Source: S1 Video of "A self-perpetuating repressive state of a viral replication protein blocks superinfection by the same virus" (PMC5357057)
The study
The authors use Agrobacterium infiltration to express turnip crinkle virus (TCV) proteins and fluorescent virus replicons in Nicotiana benthamiana leaf cells, and ask how a virus already in a cell affects a second, closely related one. p28 is one of the two TCV replication proteins.

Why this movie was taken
It is part of the description of where p28 is found inside cells. Leaves express p28 with GFP fused to its C-terminus (green), an endoplasmic reticulum marker (ER-mCherry, red) and a nuclear marker (mCerulean-NLS, shown in cyan). A construct for p19, a suppressor of RNA silencing, is included to protect the transcribed RNAs. No TCV replicon is listed for this experiment. A bright-field layer (grey) helps define cell boundaries. Single panel, merged channels, confocal microscope. The matching figure shows the same leaf area at 0, 1 and 2 min; the movie's own frame interval and scale are not given.

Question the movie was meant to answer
How is p28-GFP distributed in these cells, and does anything about it change, or stay the same, over time?

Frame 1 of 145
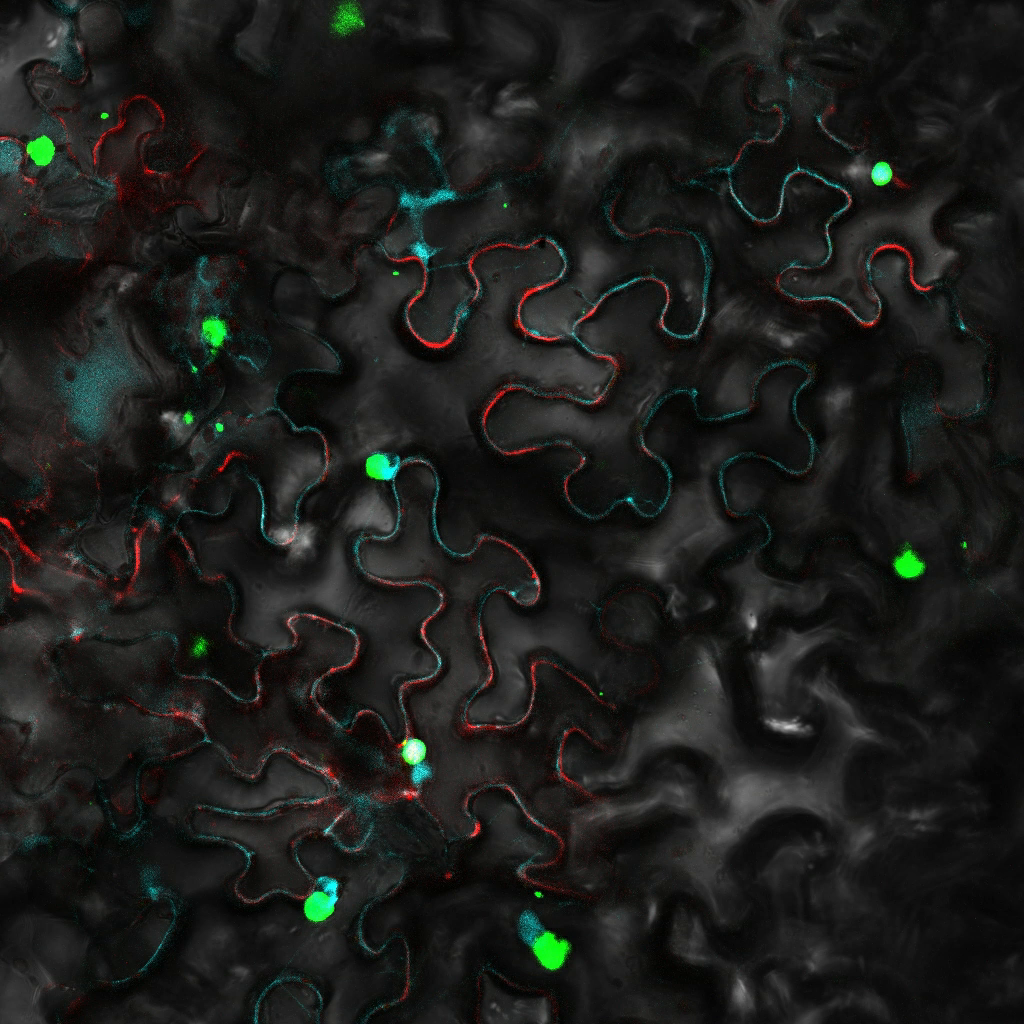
These are epidermal pavement cells of a *Nicotiana benthamiana* leaf, interlocked by their lobed walls. In such cells a large central vacuole presses the cytoplasm into a thin layer against the wall, joined by strands along which actin and myosin normally drive streaming. ER-mCherry accordingly traces the cell margins. mCerulean-NLS marks compact nuclei but also cortical cytoplasm and strands, so some of the marker is evidently not held in nuclei.

In infection, p28 works with p88, the readthrough product carrying the polymerase, to replicate TCV RNA. No replicon is listed here, so the movie tests how p28 behaves without viral replication: whether it stays dispersed or assembles, and whether its assemblies move with the cytoplasm.

p28-GFP is already highly concentrated. It forms nine large, dense bodies, mostly one per cell, plus much smaller foci, with little visible along the ER-lined cortex. Four large bodies clearly lie against a nucleus. Two bodies also show mCerulean and mCherry signal across their interior; one of them has its own nucleus beside it, so this overlap need not mean that p28 is inside a nucleus. Signal leaking between channels from such bright bodies, or marker trapped in them, could explain it. p28 probably self-associates into these inclusions, with the small foci perhaps as precursors or separate aggregates. Weak diffuse p28 could be missed beside bodies this bright. Mobility cannot be judged from one frame.

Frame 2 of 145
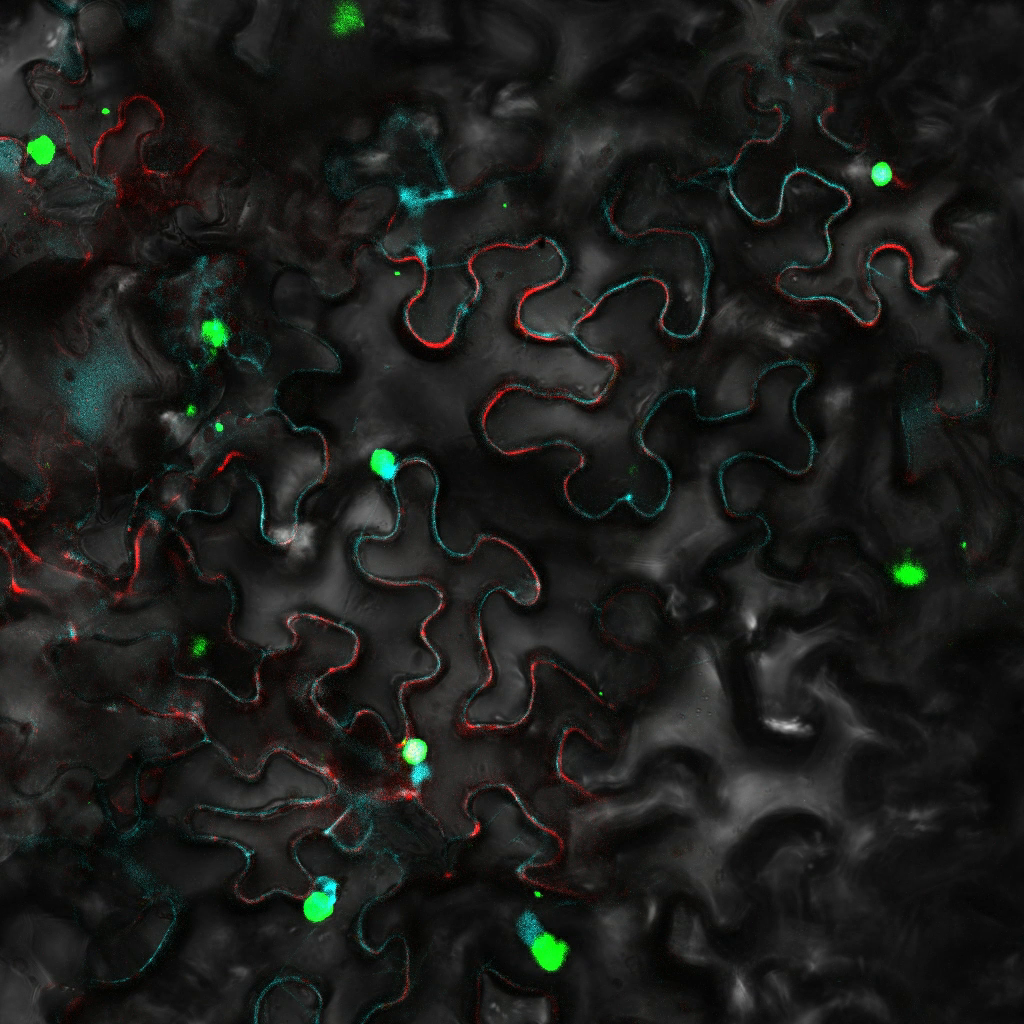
The p28 bodies stay intact and mostly in place, but some are carried within their cells. Cell margins traced by ER-mCherry hold their positions, so this is not leaf or stage drift. The large mid-leaf body shifts by about a third of its width against the nucleus beside it, and the nuclear signal changes position too, as if the two turn or tilt together. Another, toward the edge of the expressing area, moves by about a quarter of its width and looks flatter and fuzzier, which could be tilting, a change in depth or motion during the scan rather than real deformation.

The farthest traveller is probably a small one. A very faint, out-of-focus p28 focus in the cell interior seems to move about three of its own diameters toward a cell margin, if the two faint spots are the same focus. Other small foci shift slightly or not at all, and the other large bodies barely move. Near a strand junction, one mCerulean-labelled patch of cytoplasm shrinks while its neighbour grows, so the cytoplasm is flowing.

Such uneven, cell-by-cell movement suggests passive transport by cytoplasmic streaming, with some bodies perhaps held by their surroundings. No p28 body visibly divides, fuses or disperses. One step cannot distinguish directed transport from jostling.

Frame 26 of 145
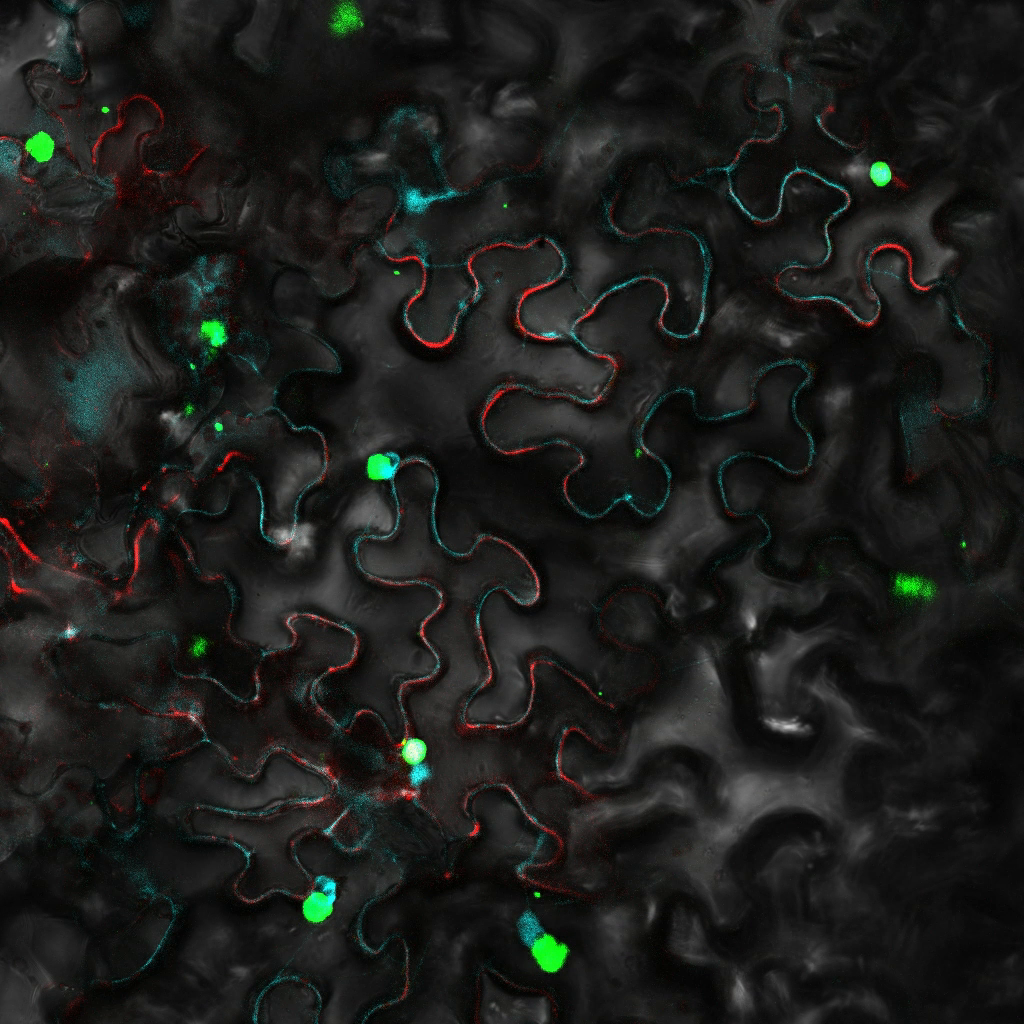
The large p28 bodies hold together, but two kinds of movement now separate. The mid-leaf body and its nucleus rock back almost to the arrangement they had at the start, which looks like confined jostling in a shared pocket of cytoplasm. The body at the edge of the expressing area instead moves on in the same direction as before, by about a third of its width, so it is drifting one way. It also looks dimmer and drawn out, probably because it is leaving the focal plane or moves during the scan.

The faint small p28 focus also moves on, by more than its own diameter, and now lies close to a cell margin, where it is several times brighter. Streaming probably carried it there and into focus. Most other small foci have not moved, so size alone does not explain mobility; where a focus sits in the cytoplasm probably matters more.

The cytoplasm around them is still active. Near the strand junction the shrinking mCerulean-labelled patch has lost about half its remaining signal, while cell margins stay fixed. p28 does not visibly spread to the ER-lined cortex, and no large bodies merge or split.

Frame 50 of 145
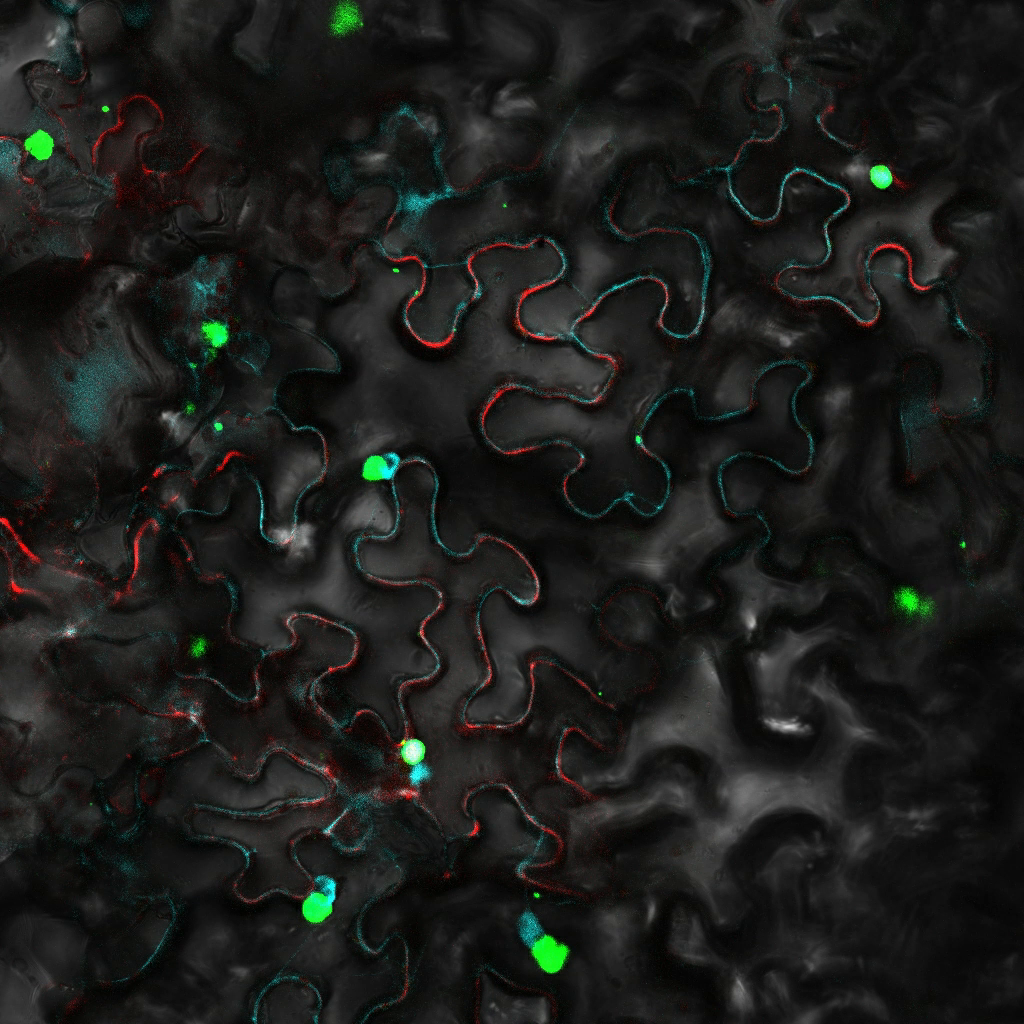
The large p28 bodies remain cohesive and keep their neighbours. Those beside nuclei barely move, and their nuclei also stay put, so the cell probably holds each body and nucleus in the same pocket of cytoplasm. The mid-leaf body shifts by only a small fraction of its width but slides slightly off its nucleus, so the two overlap less. The dark area seen in that nucleus before is still there, perhaps a nucleolus.

The body at the edge of the expressing area keeps drifting the same way, by more than a third of its width, and now looks clearly two-lobed. Because it stays blurred, it may be tilting or lying out of focus rather than dividing.

The small p28 focus has moved about one of its own diameters along the cell margin and looks sharper and brighter, which fits streaming carrying it into the focal plane better than new p28 accumulating. Most other foci hardly move. Cytoplasmic strands and patches keep rearranging, yet p28 still does not visibly spread along the ER-lined cortex.

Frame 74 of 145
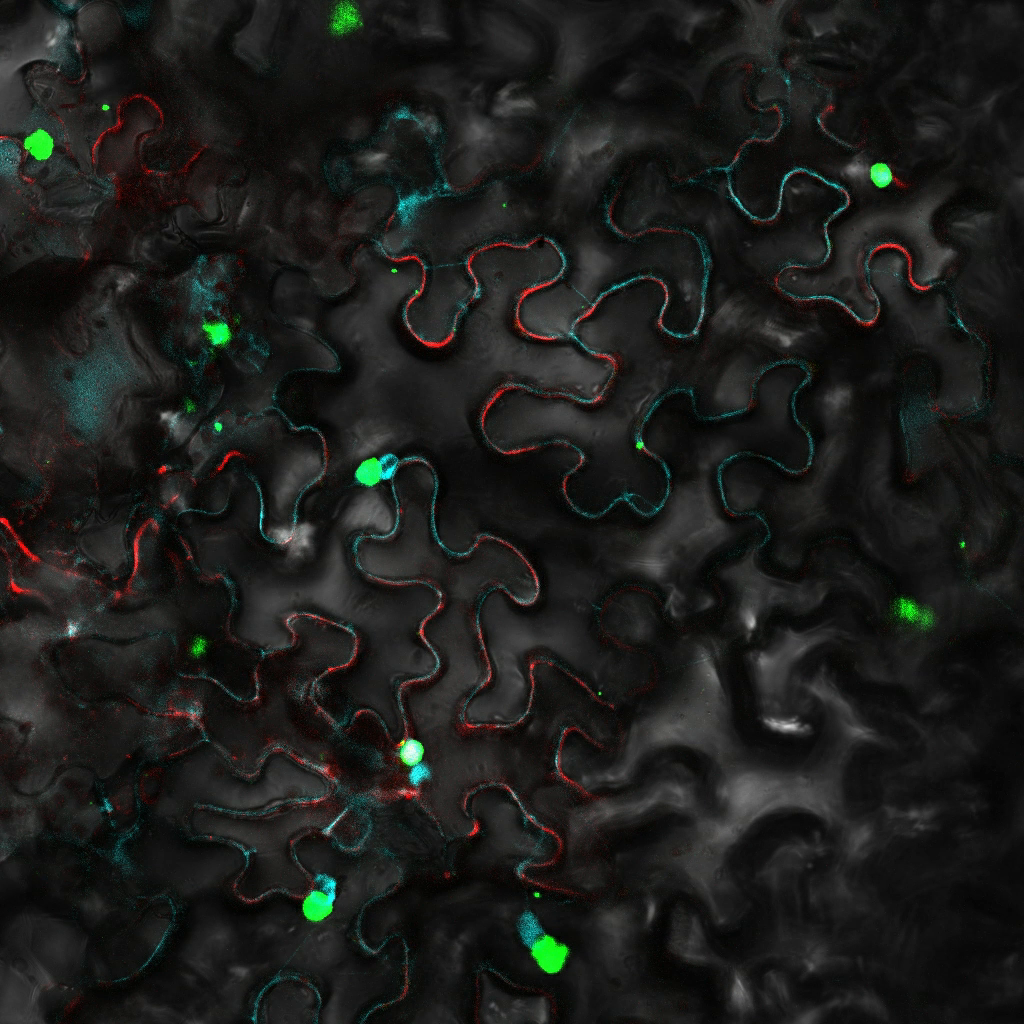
The mid-leaf p28 body begins to pull off its nucleus. It moves by about a quarter of its width, away from the nearby cell margin, while the nucleus stays almost in place, so the two no longer overlap and only touch. A thin mCerulean-labelled strand now shows on the far side of the body, pointing the way it is moving, and probably marks the cytoplasmic path it sits on. The dark centre of the nucleus, uncovered by the body, is ringed more clearly by mCerulean-NLS, which supports the nucleolus reading. The other body-nucleus pairs barely move.

Around an irregular p28 body in a strand-rich patch of cytoplasm, faint p28 patches have dimmed below and a weak one shows on its other side, while nearby mCerulean-labelled cytoplasm also changes shape. Streaming probably carries these small aggregates around the body and through the focal plane; shedding or capture of p28 cannot be excluded.

The two-lobed body at the edge of the expressing area drifts another quarter of its width without its lobes separating, which argues against division. The small focus at the cell margin slips back by about half its diameter and is at its brightest so far.

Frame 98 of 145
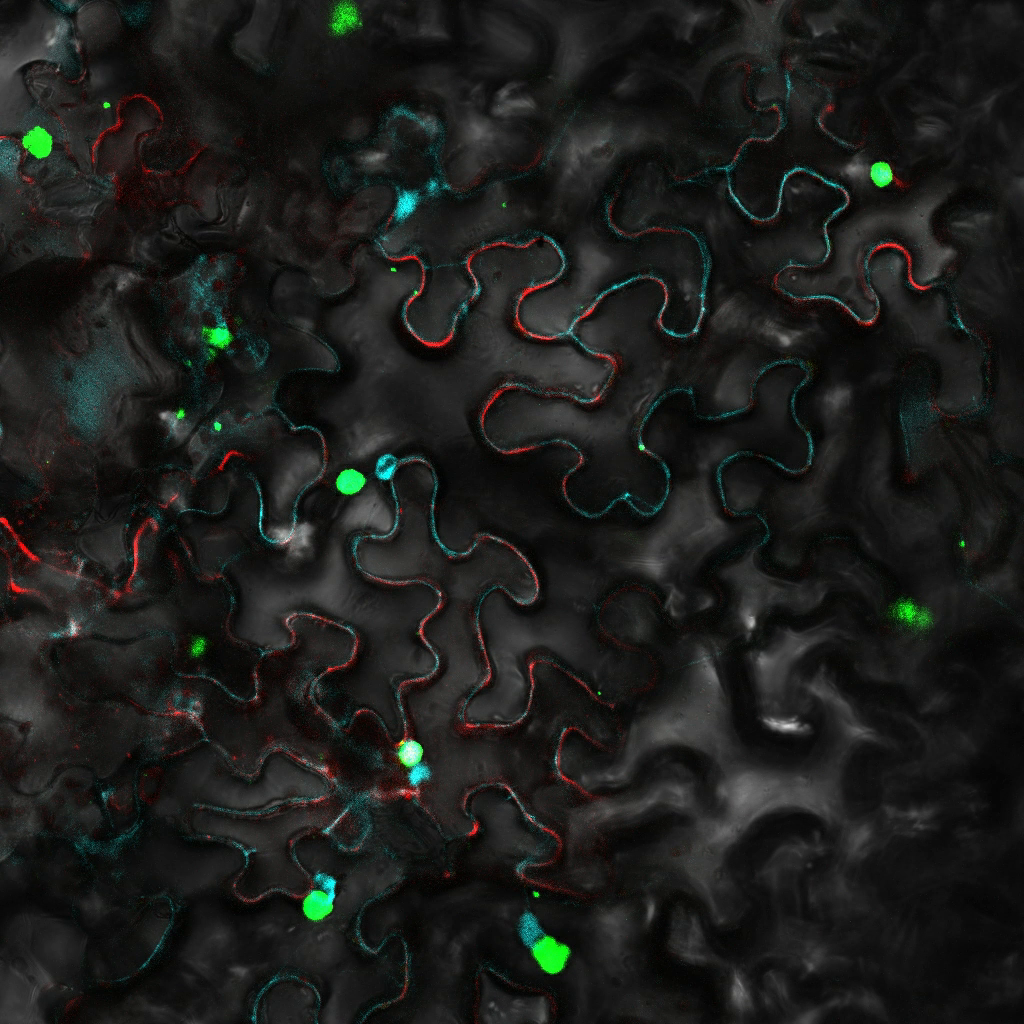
The mid-leaf p28 body comes away from its nucleus. It travels most of its own width in the direction it was already moving, opening a gap of about half its width, while the nucleus stays almost in place beside the cell margin with its dark, nucleolus-like centre still visible. This body is therefore not firmly fixed to the nuclear surface, and the earlier idea of shared confinement in one pocket of cytoplasm no longer fits this pair so well. A faint mCerulean-labelled thread lies in the gap, so body and nucleus are probably still joined by cytoplasm. The body moves toward the side where the strand showed before, which suggests that it is carried along a transvacuolar strand, though no motor or actin is labelled. It stays compact and rounded and leaves no visible p28 behind, so p28 probably coheres more strongly than it holds to the nucleus.

Other body-nucleus pairs remain in contact, so separation is not general. The body at the edge of the expressing area, which had drifted steadily, has almost stopped. Around the irregular body, faint p28 patches rearrange again, and a small one farther along sharpens as it shifts. mCerulean signal becomes denser at a strand junction elsewhere, by flow or because something, perhaps a nucleus, comes into the plane.

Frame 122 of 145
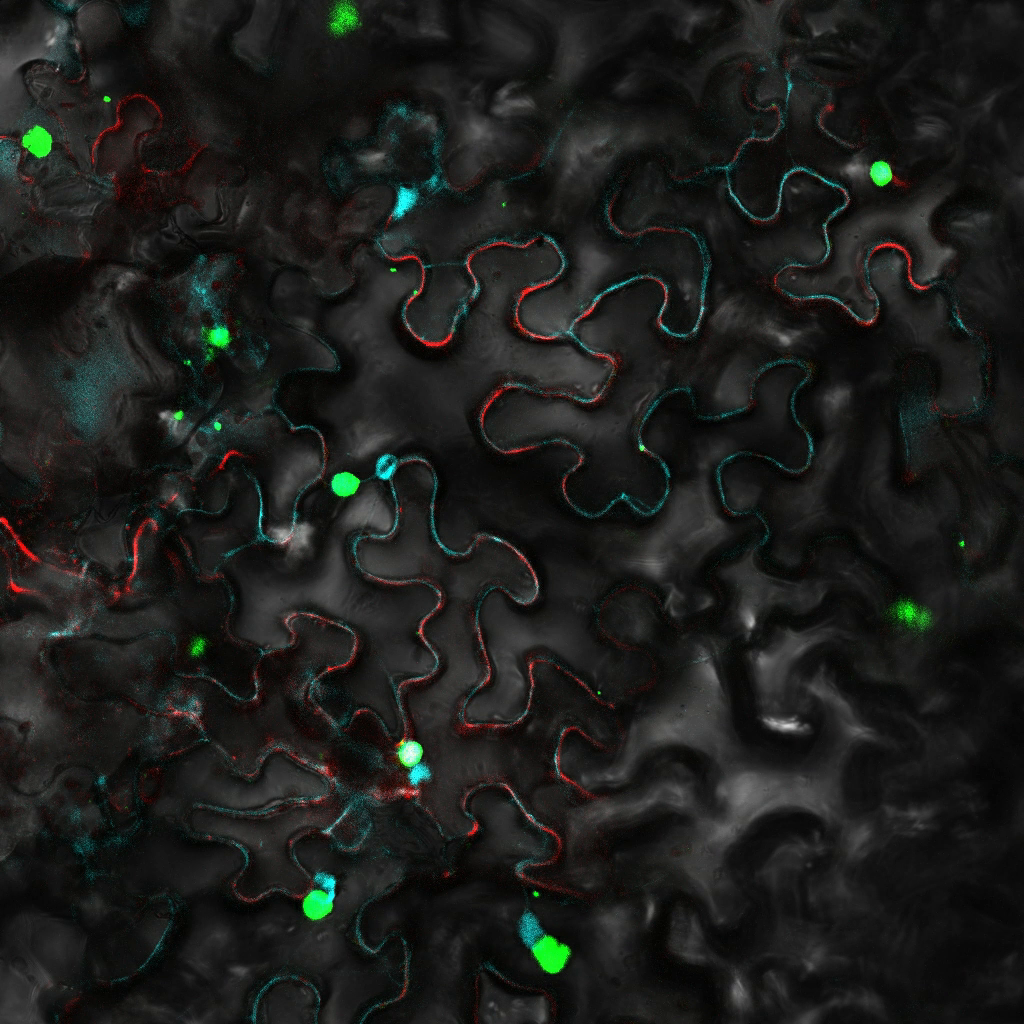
The mid-leaf p28 body stays joined to its nucleus by cytoplasm. The body drifts slightly farther away, by about a fifth of its width, and the thin mCerulean-labelled thread in the gap is now sharper and spans it completely, meeting the body where its outline is drawn to a point. This is probably a transvacuolar strand lying more fully in the optical plane. The body has left the nuclear surface but probably remains in cytoplasm continuous with that around the nucleus. The strand may carry or tether it, and the pointed outline hints at a pull between the two. No p28 is visible along the thread.

The irregular body looks rounder and more compact, and has lost about a tenth of its visible area, while faint p28 patches beneath it rearrange and one sharpens. Rotation or a change in depth could explain this as well as consolidation. The dense mCerulean-labelled mass at the strand junction elsewhere brightens further against its cell margin. The other large bodies barely move, and the two-lobed one, now almost still, stays blurred without clearly dividing. p28 remains concentrated in discrete bodies rather than spreading along the ER-lined cortex.

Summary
P28-GFP, expressed here without a listed replicon, is concentrated in discrete bodies inside living epidermal cells. It probably self-associates, and the assembly is already formed at frame 1: nine large bodies, four clearly against a nucleus, plus small foci. mCerulean-labelled strands and patches keep rearranging inside fixed cell margins, so the cytoplasm still flows, yet most large bodies barely move.

Three p28 assemblies travel farther. The body at the edge of the expressing area drifts one way from frame 1 to 74, by more than its own width in total, then nearly stops. The mid-leaf body first rocks against its nucleus, stops overlapping it by frame 74, and is separated by frame 98, with a thin cytoplasmic thread in the gap that is clearest at frame 122. One small focus seems to cross from the cell interior to a cell margin between frames 1 and 50, brightening as it comes into focus, and then stays there. Streaming probably moves all three. In other *N. benthamiana* epidermal cells, inert protein inclusions ride local cytosol flows at speeds like those of organelles and pause in still cytoplasm outside them (PMC4591342), which would explain why neighbours behave so differently.

The movie holds only seven different pictures: frame 1, then six more, each shown for 24 frames. If they evenly span the figure's 2 min, they lie about 20 s apart, so faster movements between them are missed.

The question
The movie answers this partly. All seven pictures show p28-GFP in large, dense bodies and smaller foci, with little visible along the ER-lined cortex. This pattern persists: no large body clearly forms, fuses, divides or disperses, and total visible p28-GFP stays within about 3%. Position changes in a minority, most clearly the mid-leaf body (frames 50 to 122) and the edge body (frames 1 to 74).

The movie does not settle whether p28 is inside any nucleus, whether dim diffuse p28 exists, or how bodies formed. The GFP signal is clipped in many bodies, so changes inside them would be hidden, and a stable body could still exchange molecules. Without a free-GFP control this movie alone cannot show that p28 causes assembly. The same laboratory's review reports that p28 tagged at its C-terminus forms large foci, that a replication-competent N-terminally tagged p28 is diffuse, and that untagged p28 can draw the latter into foci (PMC5788904), which supports p28 self-association.

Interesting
1. Four large bodies lie against a nucleus, suggesting that p28 aggregates coalesce or are collected there. The contact is clear in these cells, the cause a guess, and other large bodies show no nucleus in this plane. Z-stacks from early expression onward, with actin or microtubule disruption, would test it.

2. The mid-leaf body leaves its nucleus intact. A strand shows ahead of it at frame 74, a faint thread behind it at frame 98, and a complete one at frame 122. It probably moves along, or is tethered by, a transvacuolar strand, and p28 cohesion probably exceeds nuclear attachment. Separation in this plane is clear; the strand's role is uncertain. Fast three-dimensional imaging with an actin marker, plus myosin inhibition, would help. FRAP would show whether p28 exchanges within bodies.

3. Some bodies show mCerulean signal inside, and it is not simply overlap with a nucleus. The mid-leaf body keeps it after leaving its nucleus, and another, with its own nucleus beside it, also shows mCherry signal. Another equally clipped body shows almost none. GFP bleed-through from the brightest bodies, or marker trapped in the aggregate, could explain this; I am unsure which. Single-label controls, unsaturated z-stacks and a nuclear-envelope marker would decide.

